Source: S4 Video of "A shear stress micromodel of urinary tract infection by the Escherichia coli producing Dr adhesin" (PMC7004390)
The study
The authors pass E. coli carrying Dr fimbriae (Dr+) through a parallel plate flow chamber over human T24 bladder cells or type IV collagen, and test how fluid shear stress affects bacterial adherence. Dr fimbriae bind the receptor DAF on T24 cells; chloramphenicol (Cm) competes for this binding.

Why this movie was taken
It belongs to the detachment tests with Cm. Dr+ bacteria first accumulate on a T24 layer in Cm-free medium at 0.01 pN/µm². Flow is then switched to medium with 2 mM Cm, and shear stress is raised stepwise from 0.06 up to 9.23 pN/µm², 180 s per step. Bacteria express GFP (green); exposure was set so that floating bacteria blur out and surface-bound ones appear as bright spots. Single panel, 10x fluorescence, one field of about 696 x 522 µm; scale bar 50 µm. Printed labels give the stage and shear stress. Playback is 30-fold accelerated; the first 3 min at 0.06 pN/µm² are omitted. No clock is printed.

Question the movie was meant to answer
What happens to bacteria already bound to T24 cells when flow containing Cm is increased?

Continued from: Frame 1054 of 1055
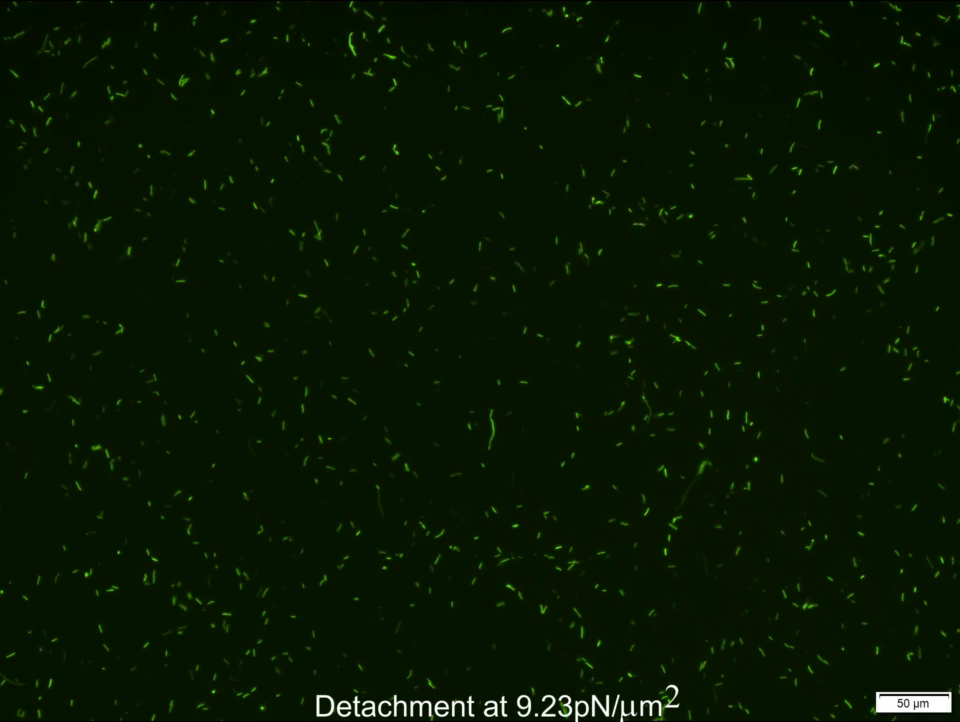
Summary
Dr+ E. coli hold onto T24 cells probably through many weak Dr–DAF bonds sharing the drag, so a bacterium leaves only when most are open together. Chloramphenicol blocks DraE attachment to DAF and should hinder re-formation of opened bonds. At 0.01 pN/µm² without drug (about frames 1–73), hundreds of rods stay put. Cm then flows through eight nominal three-minute steps, the first not shown, about 24 minutes in all. From 0.14 to 1.15 pN/µm² (roughly 3–15 minutes in Cm), only about 1–3% of tracked bacteria are lost per step; a few weakly held cells swing, jump or leave. Mobile bacteria seen around switches mostly wash through. Loss is about 4% at 2.31, 9% at 4.62 and 10% at 9.23, several elongated cells failing in stages. A ring-like group leaves at the last switch. By the end there are roughly 15–20% fewer bright bacteria, and the survivors have edged about 2–3 µm downstream.

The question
Most bacteria already bound to T24 cells stay bound when Cm-containing flow is raised to 9.23 pN/µm². They do not wash off en masse; losses are modest, gradual and concentrated at the higher steps (frames 220, 496 and 775 against 1054; 787–913 for staged losses). About two-thirds of individual cells can be followed from the start of the Cm phase to the end, a lower bound because crowding and jumps break tracks. The movie answers the mechanism only partly. In the study's companion Cm-free ramp on T24 cells, bacteria also persist, losing 3–6% per step to 4.62 and about 11% at 9.23, so I see no clear extra release with Cm. That is one field each, with different layers and step lengths. Durable Dr–DAF bonds cannot be separated from other contacts.

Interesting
1. Some elongated cells pivot, slide and then detach (frames 220–355, 643–913), while the central filament holds. Bond distribution along the body may matter as much as length. The events are clear, but the cause is moderately uncertain. Test by tracking retention against cell length, with labelled fimbriae and DAF.

2. The ring-like group recoils about 5 µm at one switch, moves about 15 µm downstream and leaves at the next (775–917). A protruding T24 cell is probably tipping and rolling off with its bacteria; a companion recording shows a bacteria-laden T24 cell rolling. Confidence is moderate, since a loose cluster could also break up. Test with a T24 membrane label.

3. Bound bacteria spring back upstream at each high-shear switch, by about 0.15, 0.4 and 0.6 µm at the steps to 2.31, 4.62 and 9.23, then creep downstream under load. The shift varies from cell to cell. The Cm-free T24 ramp shows recoil too, but bacteria on collagen-coated dishes barely move, so the T24 surface or its membrane tethers probably stretch; confidence is moderate, because the collagen run may not have had the same dip in flow. Test with labelled T24 membrane and DAF during a controlled flow pause.

